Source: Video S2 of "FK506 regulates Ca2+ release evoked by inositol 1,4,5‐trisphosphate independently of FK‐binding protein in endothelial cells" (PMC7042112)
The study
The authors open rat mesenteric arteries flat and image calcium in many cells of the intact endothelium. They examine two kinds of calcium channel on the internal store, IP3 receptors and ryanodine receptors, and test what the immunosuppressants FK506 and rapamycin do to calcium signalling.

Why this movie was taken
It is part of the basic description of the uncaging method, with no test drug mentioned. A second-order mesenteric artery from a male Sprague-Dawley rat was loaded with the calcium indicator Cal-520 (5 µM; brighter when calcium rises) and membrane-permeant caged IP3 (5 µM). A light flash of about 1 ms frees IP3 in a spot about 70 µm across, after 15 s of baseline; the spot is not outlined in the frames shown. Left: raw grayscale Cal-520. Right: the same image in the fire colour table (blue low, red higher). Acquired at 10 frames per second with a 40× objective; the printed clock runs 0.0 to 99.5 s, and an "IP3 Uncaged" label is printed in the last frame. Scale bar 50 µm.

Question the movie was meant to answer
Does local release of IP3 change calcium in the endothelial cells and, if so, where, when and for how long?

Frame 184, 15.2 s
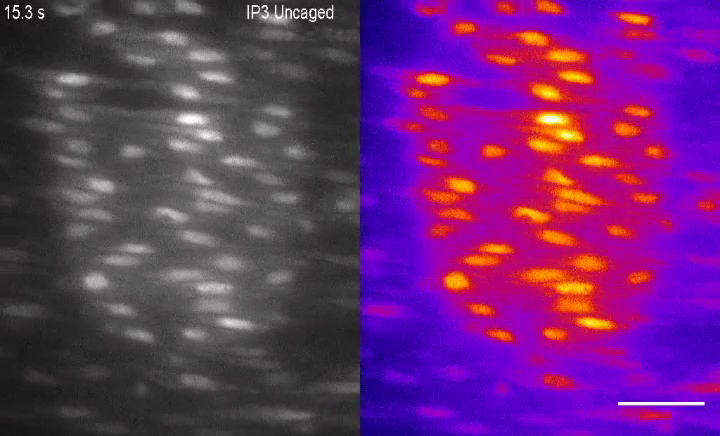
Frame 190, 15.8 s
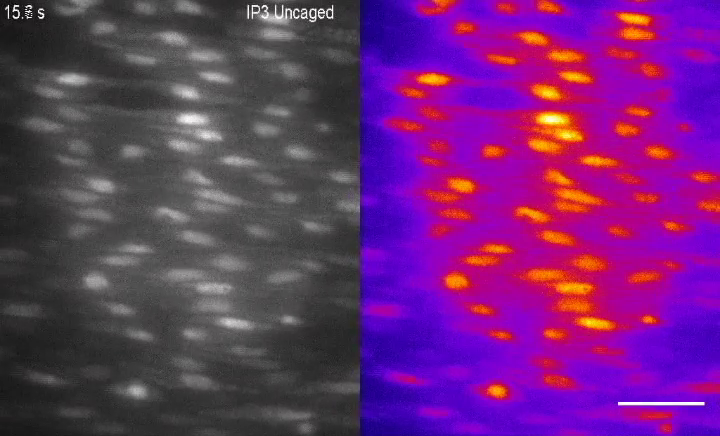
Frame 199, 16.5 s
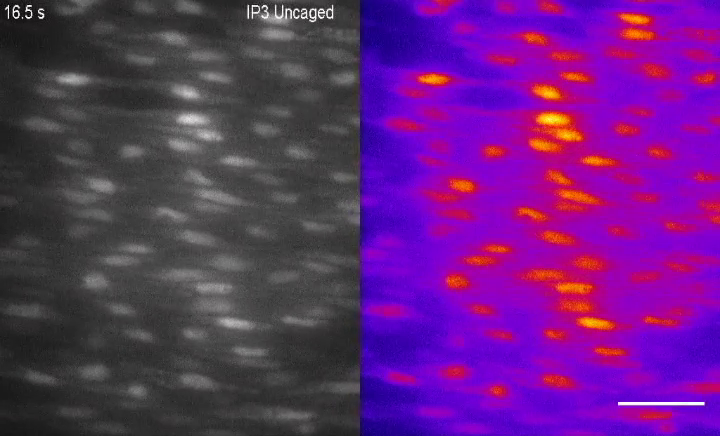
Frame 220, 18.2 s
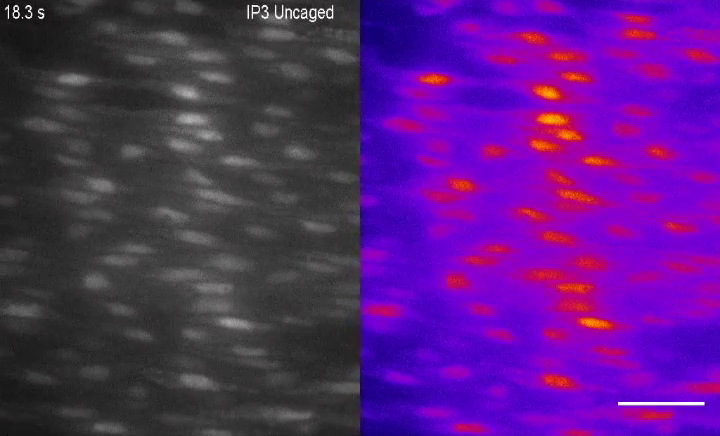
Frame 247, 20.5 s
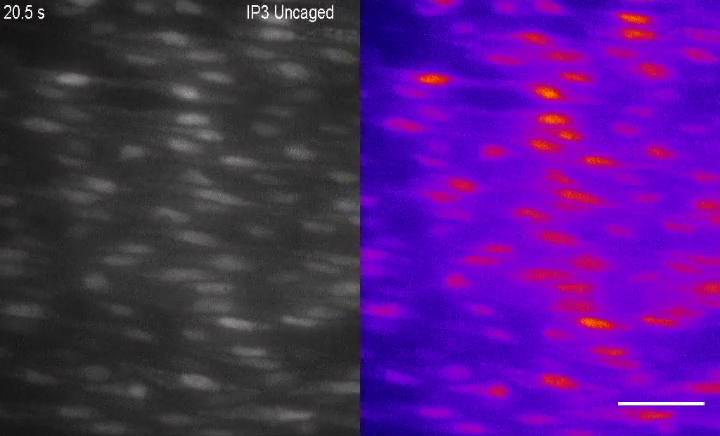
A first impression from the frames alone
The early long-range response leaves no late plateau, so it may be fast spread and not scattered uncaging. Seen: by 15.3 s on the printed clock, cells more than 40 µm beyond this end are strongly bright, yet from about 34 s they lie outside the plateau, which stops near the end of the 15.0 s patch. Inference: if the plateau marks cells that received flash or IP3 directly, many of these cells were recruited by neighbours within about 0.3 s, faster than the roughly 70 µm/s cited in the notes. This weakens note 4's scattered-light explanation. A plateau that needs a threshold dose of IP3 or light would keep scattered uncaging possible.

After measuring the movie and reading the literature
Late calcium rise stays near the flashed spot
After a flash frees IP3 in a spot of artery lining, cells beyond one side of the spot flare within about 0.2 s and then only fade (0 of 16 rise again), while all 22 cells measured well inside the spot show a second, slower calcium rise between 25 and 50 s.

First, what is missing: no flash map, graded flash, faster imaging or blocker exists for this recording, so no cause is tested. It is one movie.

When IP3 is freed by a flash in a disc of artery lining, calcium jumps in the disc and then around it. The first reader noticed that cells beyond one end brighten very early but lack the later glow, and argued that they were recruited by neighbours.

The observation holds. The movie is steady; its interlaced blends could be split into separate 15.1 and 15.2 s images. In 0.1 s the front moves 33-40 um toward the end far from the scale bar and much less elsewhere. All four upper responders more than 40 um out reach half-peak 0.14-0.19 s after the disc; seven equally distant cells elsewhere take about a second.

The glow is a dip near 25 s and a second rise to about 50 s. It occurs in 22/22 inner-disc cells and 0/16 upper outside cells, whichever of three windows is used, and the difference survives peak matching and haze subtraction. Upper cells are not silent at 34 s; they are fading.

The border is less exact than a disc. Eight of eight fast cells up to 15 um outside on the sides and bottom also rise, as do 3/22 slow outside cells, and one upper cell just inside the border does not. Of 21 clearly delayed cells, 2 rise. So the late rise probably, not certainly, marks a high flash dose.

That these cells were recruited by neighbours does not follow. A weak dose of stray light could also give a spike without the late rise. For light: onset nearly independent of distance (at least ~210 um/s), on one side only, against 70 um/s published and about 116 um/s here in other directions. For recruitment: upper peaks are at least as high as disc peaks, while the laboratory reports amplitude linear with flash power, and onsets do lag. I put stray light at 45%, fast recruitment at 35%, a sensitive patch at 15%.

The source analyses only directly uncaged cells. Figure 2 shows spill beyond the circle and a late shoulder in targeted cells; Figures 6-9 plot 10 s. Waves beyond the spot are known; the inside/outside difference in the late rise was not found in the passages and searches made.

Decisive tests: map the flash with a caged fluorophore; attenuate it and ask whether a weak dose gives a full spike without the late rise; repeat with the Gq blocker YM254890, which should remove recruited responses only.

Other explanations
A. Fast cell-to-cell recruitment (reader's reading), ~35%. For: onset lag (sector t50 14.99-15.22 s vs 14.94-15.01 s in the disc), full-sized spikes, and no late rise, as in 19/21 clearly delayed cells. Against: needs at least ~210 um/s (CI limit; point estimate ~470), against the published 70-73 um/s and ~116 um/s (about 70-300) in this movie's other directions (n=20). At 10 Hz, flash time within the exposure unknown, this speed is only a rough bound.
B. Local patch of unusually IP3-sensitive cells, reached by light or wave, ~15%. For: large peaks and slower early decay of 12 fast upper cells. Untested.
C. The late rise is a separate flash effect (UV stress, store-operated entry), not an IP3-dose marker. Not excluded. An instantaneous photoproduct is disfavoured by the 25 s dip. A flash without caged IP3 is reported to give no detectable Ca response (PMC6341391), but I saw no statement on this late window.
D. Drift, haze or blending as the cause: rejected (0.1 px; contrast holds after local subtraction, 22/22 vs 0/16; fields split).

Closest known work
Nearest: PMC12243451 (opened, passages). Same preparation and caged IP3; waves beyond the spot at 73+/-7 and 70+/-13 um/s, lasting tens of seconds, via PLC/Gq. Left as new: the one-sided near-simultaneous spread and, mainly, a second rise that upper outside cells lack (0/16 vs 22/22).
PMC9328419 (opened, passages): same lamp and ~70 um spot; waves recruit cells not directly activated; amplitude and spread linear with light. No late-phase comparison in the passages read.
PMC6341391 (opened, passages): flash without caged IP3 gives no detectable Ca response; 512 px = ~166 um, whereas this movie's bar implies ~209 um.
PMC6891240 (opened, passages): uncaging in intact mesenteric endothelium, spot ~80 um; no spread or late-phase comparison in the passages read.
PMC7042112: source. Other papers seen only as search entries.

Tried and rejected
Drift and blending. Haze: local annulus subtraction leaves the contrast. Smaller peaks as the cause of a smaller plateau: rejected by peak matching. Selection on onset: repeated in a geometric sector (13 cells, 0/13 rise; similar slope). Window choice: two alternatives, 22/22 and 0/13 both times. My earlier wording that the late rise marks exactly the flashed disc: withdrawn after counting border cells. The fast/slow split in a check included low-amplitude haze ROIs and is not used. Searches for dose-dependent latency, a late phase confined to flashed cells and faster waves found no direct match.

